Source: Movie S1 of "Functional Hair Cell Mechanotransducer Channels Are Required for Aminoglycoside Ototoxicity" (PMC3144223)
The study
The authors culture whole cochlear explants from newborn rats and examine how aminoglycoside antibiotics, which can damage hearing, might get into sensory hair cells. They test two proposed routes, mechanotransducer channels and endocytosis, using drugs that block each.

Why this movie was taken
It is part of the basic live-imaging description of the labelled drug, with no blocker mentioned. A cochlea from a P4 rat (caption; a related figure legend says P3) was cultured overnight, then given 3 µM GTTR, which is gentamicin conjugated to the dye Texas Red. The single greyscale panel should be red GTTR fluorescence, where brighter means more GTTR. Two-photon microscopy gives a thin optical section; the methods say the middle turn of the organ of Corti was imaged, with GTTR added directly to the culture. Printed labels mark three rows of outer hair cells (OHC) and one row of inner hair cells (IHC). One image per minute for 1 h, 60 frames. No clock or scale bar is printed.

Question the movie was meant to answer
Where does GTTR signal appear in the tissue over the hour, in which cells, and how does it change with time?

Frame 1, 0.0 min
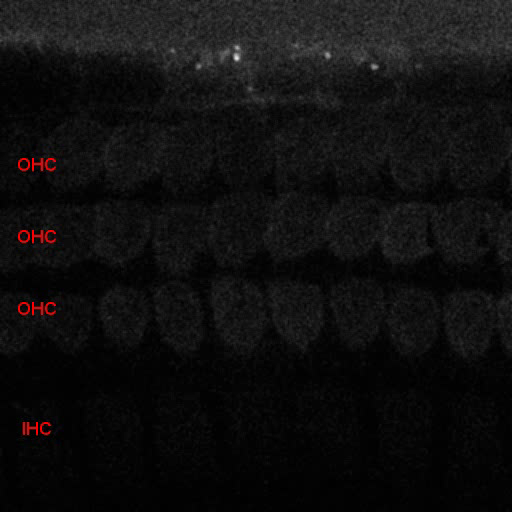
This is the organ of Corti, where one row of inner hair cells sends most sound information to the brain and three rows of outer hair cells amplify vibration. Each hair cell carries apical stereocilia whose deflection opens cation-permeable mechanotransducer channels; some are open at rest, and the negative cell interior draws in cations. Gentamicin is a polycation, so it could enter through these channels, or be taken up by endocytosis into vesicles. The two routes predict different patterns: diffuse cytoplasmic GTTR, or puncta first.

At this first time point the drug is mostly still outside. The bath beyond the outer edge of the epithelium has an even GTTR haze, while a few bright puncta lie along that edge, probably drug bound to or taken up by cells there, or debris. The outer hair cell bodies already show a faint, even signal, clearest in the row nearest the inner hair cells and in some second-row cells; inner hair cells are barely detectable. This could be early GTTR entry or autofluorescence, which one frame cannot separate. The spaces between rows, occupied by supporting cells (Deiters' and pillar cells), are darker still, and no distinct puncta stand out inside the hair cells.

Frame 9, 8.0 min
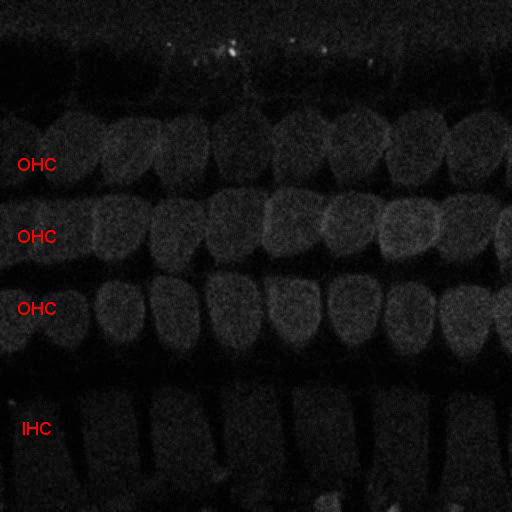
The hair cells are accumulating GTTR within minutes. All three outer hair cell rows brighten gradually, and inner hair cells, barely detectable before, now show as faint, even bodies separated by dark gaps. This continuing rise makes autofluorescence alone an unlikely source, although a focus shift or drug mixing probably contributed to the first-minute change, when the bath haze dropped abruptly.

Drug signal spreads through the cell bodies without distinct puncta, as expected if GTTR enters the cytosol through mechanotransducer channels open at rest. It does not exclude endocytosis, because vesicles too small to resolve would also look diffuse. Several second-row cells have a brighter rim, perhaps from drug bound at the lateral membrane or to structures just beneath it. Uptake varies between neighbours, possibly reflecting different numbers of working channels. The supporting-cell spaces between rows stay dark, so accumulation is selective, but a few small, unidentified bodies beyond the inner hair cells also become labelled.

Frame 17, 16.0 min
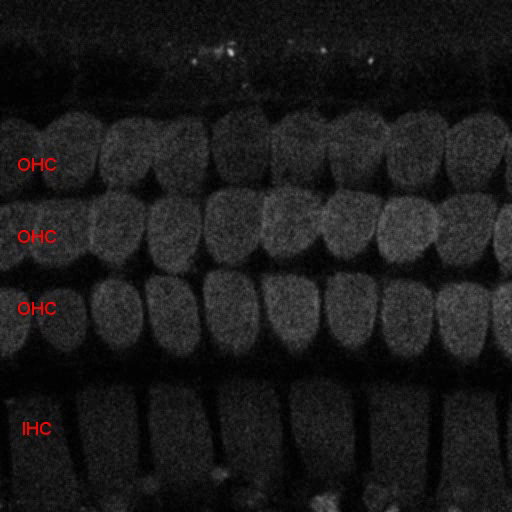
Hair cells keep accumulating GTTR at a strong, steady pace, with no sudden step. All three outer hair cell rows gain about half again their 8 min brightness. Inner hair cells gain a similar proportion but remain only about half as bright as the two inner rows of outer hair cells, perhaps because the influx is smaller relative to their volume or because this section cuts them at a different level.

The outer hair cells, already ahead of the bath haze by 8 min, are now two to three times brighter than it, which suggests they concentrate the drug rather than just equilibrate with it. The negative cell interior would pull in the polycation, and binding to anionic molecules could retain it, although dye brightness may differ between cytoplasm and medium. In the brightest second-row cell, the interior is starting to close the gap with the rim, consistent with GTTR filling the cytosol, though a slight focus change could also soften the rim.

Cells that led earlier still lead, and one outermost-row cell stays at about 70% of its neighbours, so uptake differences persist. Hair cells still show no clear puncta, while the small bodies beyond the inner hair cells become more distinct.

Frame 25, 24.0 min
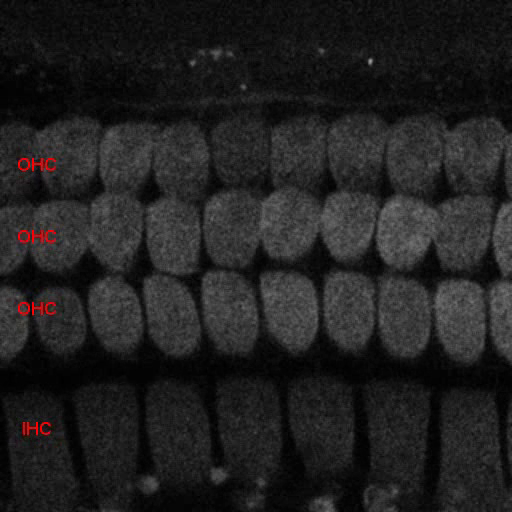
The hair cells are still taking up GTTR, more slowly than before but by a clear margin: every outer row and the inner hair cells gain about a quarter over these eight minutes. The same proportional rise in four rows lying at different places in the section is easier to explain by continuing influx than by focus, although cell outlines and a faint line beyond the outermost row shift slightly. Influx therefore still exceeds loss in both hair cell types; inner hair cells gain less only in absolute terms because they started dimmer.

GTTR remains diffuse inside each outer hair cell, and the rims have almost merged with the interior, as expected if drug fills the cytosol, though the focus change could also soften them. The dim outermost-row cell still lags its neighbours while the second-row leader stays ahead, so the difference is probably a lasting property of each cell, such as how many channels it has open at rest.

Beyond the inner hair cells, some small bodies now hold patchy, partly ring-like signal, perhaps from drug in compartments or bound to debris. Clumps that large would be visible in hair cells, but smaller vesicles could still be missed.

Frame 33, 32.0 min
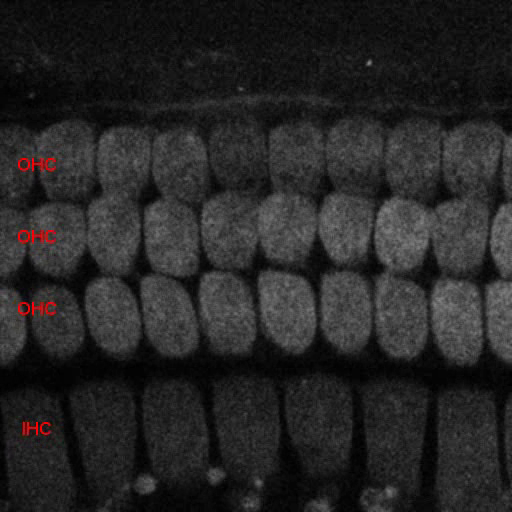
The hair cells continue to gain GTTR, at a falling rate: outer and inner hair cells alike brighten by about 13-16%, against about a quarter in the previous eight minutes and well above frame-to-frame variation. Influx still exceeds loss, and the slowing may mean that trapped drug reduces the driving force or that binding sites fill; bleaching could exaggerate it. Focus also shifts, since several puncta along the outer edge fade while the faint line beyond the outermost row sharpens.

The signal inside outer hair cells remains mostly diffuse, without convincing puncta, and the narrow supporting-cell spaces between rows remain far dimmer than the hair cells, so there is no clear spread to neighbours. The larger cells beyond the outermost row, probably Hensen's cells, no longer look darker than the haze; they may have taken up a little drug, or the shifting section may now include some haze there. The dim outermost-row cell and the bright second-row cell keep their ranks, which again suggests stable differences in uptake or retention. Bodies beyond the inner hair cells keep brightening and are now about as bright as many outer hair cells.

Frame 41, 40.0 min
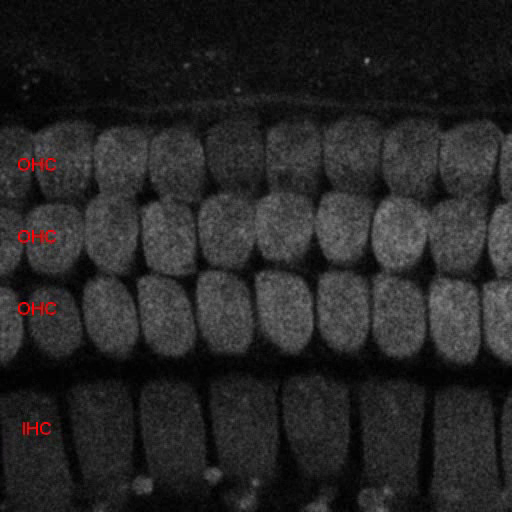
The hair cells end this interval holding roughly the GTTR load they had eight minutes ago, but not because brightness was flat. All four rows rise a further 6-8% until about 36-38 min and then dip together by a similar amount; the bath haze and the outer supporting cells dim as well. A dip shared by cells and medium is more likely a focus or detection change than hair cells losing drug, so it does not show that uptake has stopped. Puncta along the outer edge reappear as the nearby line softens, which also points to a small focus shift.

The dim outermost-row cell still holds about 70% of its neighbours' signal, and the second-row leader about 130% of its row, the same proportions as at 8 min, so the absolute gaps have roughly doubled. That is what cells with different influx rates would do; they show no sign of converging on one ceiling.

GTTR stays mostly diffuse in outer hair cells, and supporting-cell spaces between rows stay far dimmer. In inner hair cells, very faint flecks near the end facing the outer hair cells recur in the same places from frame to frame, the first hint of drug in compartments. Outer hair cells keep smooth outlines with no obvious swelling or blebbing, so they retain the drug without visible damage; in other studies, aminoglycoside-induced death usually takes hours.

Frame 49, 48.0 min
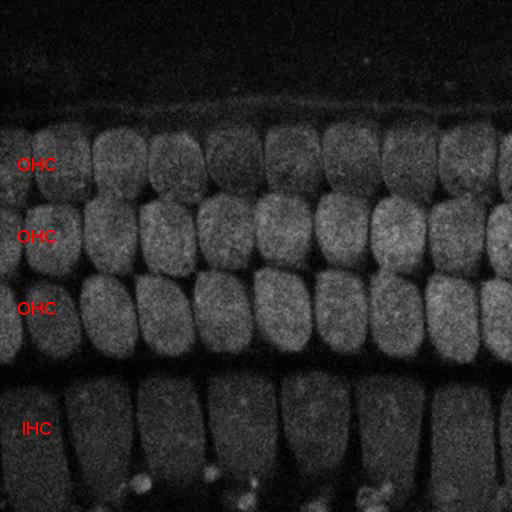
The hair cells are gaining GTTR signal again after the shared dip. From about 44 min all rows brighten and by 48 min pass or match their earlier peak: outer rows are about 8-12% brighter than at 40 min and inner hair cells nearly 20%, although inner cells are still only a little over half as bright as the two inner rows of outer hair cells. Uptake has slowed but probably not reached balance; a moving optical section contributes, since puncta along the outer edge fade and the inner hair cells' outlines change. The bright second-row cell still leads and the dim outermost-row cell still lags.

The drug is also becoming less even inside cells. Several inner hair cells show faint flecks in the half facing the outer hair cells; they barely stand out in one frame but recur at the same places, so they are structure rather than noise. Outer hair cells look slightly grainier. Some of the GTTR could be gathering in vesicles or on organelles, either by endocytosis or by sequestration after entering the cytosol, or the section may be moving into a vesicle-rich level. Most of the drug remains diffuse.

In the outermost row, the dim cell and a few neighbours start to look darker on the side facing the second row. Supporting-cell spaces between rows remain much dimmer than hair cells, and no hair cell visibly swells or blebs.

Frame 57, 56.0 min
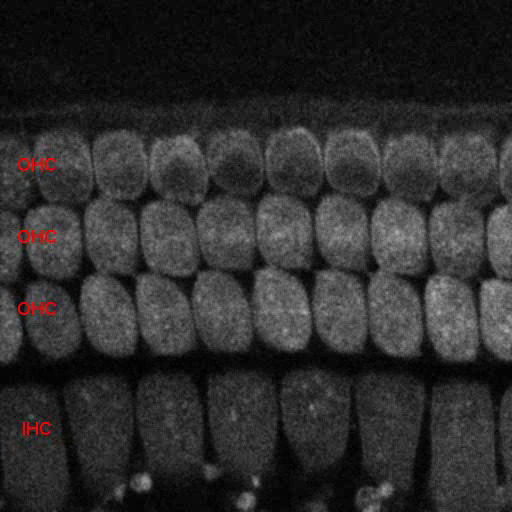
Hair cell GTTR signal is still creeping up: over these eight minutes the second and third rows and the inner hair cells gain about 7-12%, so the cells have slowed without clearly reaching a plateau. The drug also looks unevenly distributed in the outermost row. The shading that began at about 48 min deepens into a dark zone on the side facing the second row, with a brighter rim and crescent on the outer side; in the clearest cells the dark side falls from about three quarters to half the brightness of the outer side. The drug probably has not moved: a slow focus or tilt change, also suggested by the line beyond this row blurring into a broad band, may be bringing a GTTR-poor structure into the section. In a mouse study using this method, the plane was set between the nuclei and the apical surface (PMC3554584), so either is possible. The cuticular plate fits better: in newborn cochleae its actin leaves a free crescent on the outer side (PMC13072209). The outer part of the once dim cell is now nearly as bright as its neighbours', so section level explains part of the dimness I attributed to uptake or retention.

In at least two inner hair cells, flecks have become distinct puncta, strengthening the hint that some GTTR sits in vesicles or organelles, though the shifting section may have brought them into view and the route there is unresolved. Most signal remains diffuse, spaces between rows stay much dimmer, and no cells swell or bleb.

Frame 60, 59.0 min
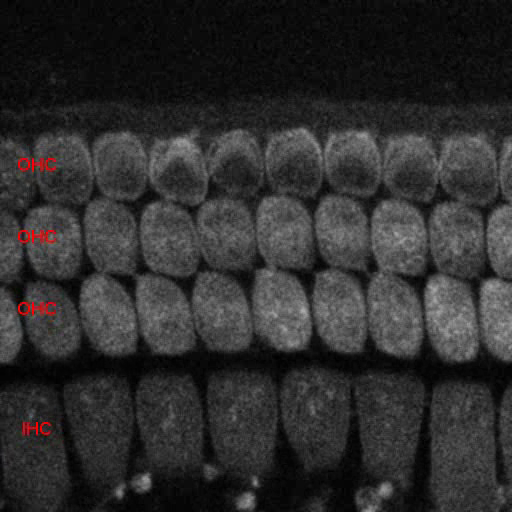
The hair cells end the hour with only small changes in GTTR signal over the last three minutes: the third row and inner hair cells edge up while the second row slips slightly, all by amounts a moving section could produce. In the outermost row, the GTTR-poor zone sharpens and now reaches cells farther along the row that were nearly even at 56 min. This spread from cell to cell, as the outer part of each cell brightens, suits a slowly tilting section better than drug moving inside each cell. The arch-shaped border and brighter outer crescent still fit the cuticular plate, but the nucleus is not ruled out.

In several inner hair cells, small clusters or short streaks persist in the half facing the outer hair cells. They are therefore more than noise and probably reflect drug in vesicles or organelles, whether delivered by endocytosis or sequestered from the cytosol.

Over the hour, diffuse hair-cell signal preceded visible puncta, outer hair cells stayed brighter than inner ones, and the spaces between rows stayed much dimmer. This suits direct cytosolic entry, probably through transduction channels, as does the lack of GTTR uptake in mouse hair cells with defective tip links (PMC3554584). But early puncta could have been lost in noise or outside the section, so the order here is weak evidence and the route needs blockers.

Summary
Hair cells take up GTTR strongly, hold it, and are still gaining slowly late in the hour. Gentamicin is a polycation, so the negative cell interior would draw it through transduction channels open at rest; endocytosis could deliver it in vesicles instead. At 0 min most drug is in the bath, and outer hair cells are only faintly visible. By 8 min all three outer rows and the inner hair cells have begun to fill diffusely, and outer hair cells already exceed the bath haze, probably because membrane voltage and intracellular binding concentrate the drug. They reach about half their final brightness by roughly 14-16 min. The rise then slows, from about 50% per eight minutes at first to about 15% by 32 min. A dip at about 38-43 min hits all rows and the bath together, so it is probably optical; afterwards the rise resumes, and by 56 min the rows are about 25-35% brighter than at 32 min. Outer hair cells stay brighter than inner ones, and neighbours keep unequal loads. Faint flecks recur in inner hair cells from about 35-40 min and become clearer puncta by 56-59 min. From about 48 min a GTTR-poor zone appears in outermost-row cells, probably because the section shifts. No hair cell visibly swells or blebs.

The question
The movie answers where and when clearly within this section, but only partly for subcellular location and rate. GTTR appears in all three outer hair cell rows and, at a little over half that brightness, in inner hair cells, while the supporting-cell spaces between rows stay much dimmer. Small unidentified bodies beyond the inner hair cells also label, eventually as brightly as outer hair cells, and cells beyond the outermost row lose their early dark contrast, by slight uptake or section shift. The 0, 8, 16 and 32 min frames show the decelerating rise, and 40, 48 and 56 min show that it has not clearly ended. Diffuse signal precedes visible puncta, which suits direct cytosolic entry, but unresolved vesicles would also look diffuse and the section moved before the puncta became clear. Focus drift, possible bleaching and a single depth limit quantification. In mouse, tip-link mutants fail to take up GTTR (PMC3554584), which supports the channel route; here the route needs the blockers.

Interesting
Neighbouring outer hair cells fill in proportion: from 8 to 48 min one second-row cell stays about 30% brighter than its row and one outermost-row cell stays about 30% dimmer than its neighbours. Different influx rates would do this, through working channel number, resting voltage or binding capacity. I am confident of the spread, less of its cause: by 56 min the outer part of the dim cell nearly matches its neighbours as the section shifts. Z-stacks, followed by recording transduction currents from the same cells, would test this.

Inner hair cell puncta become clear late, in the half facing the outer hair cells. The cytosol may pass drug to lysosomes or mitochondria, endocytosis may add a slower pool, or the section may have moved to a vesicle-rich level. In zebrafish hair cells, the gentamicin relative G418 enriches in vesicles within 5 min (PMC11602426), so late appearance here may partly reflect visibility. I am confident the puncta are real, unsure of their origin. Organelle markers, an endocytic tracer and washout would help.

Outermost-row cells contain a sharply bordered GTTR-poor zone at 59 min. It could be the cuticular plate, whose actin leaves a free crescent on the outer side in newborn cochleae (PMC13072209), or the nucleus, which would mean one of these excludes or binds little drug. The zone is clear; its identity is not. Z-stacks with live actin and nuclear labels would decide, and separate drug redistribution from section tilt.

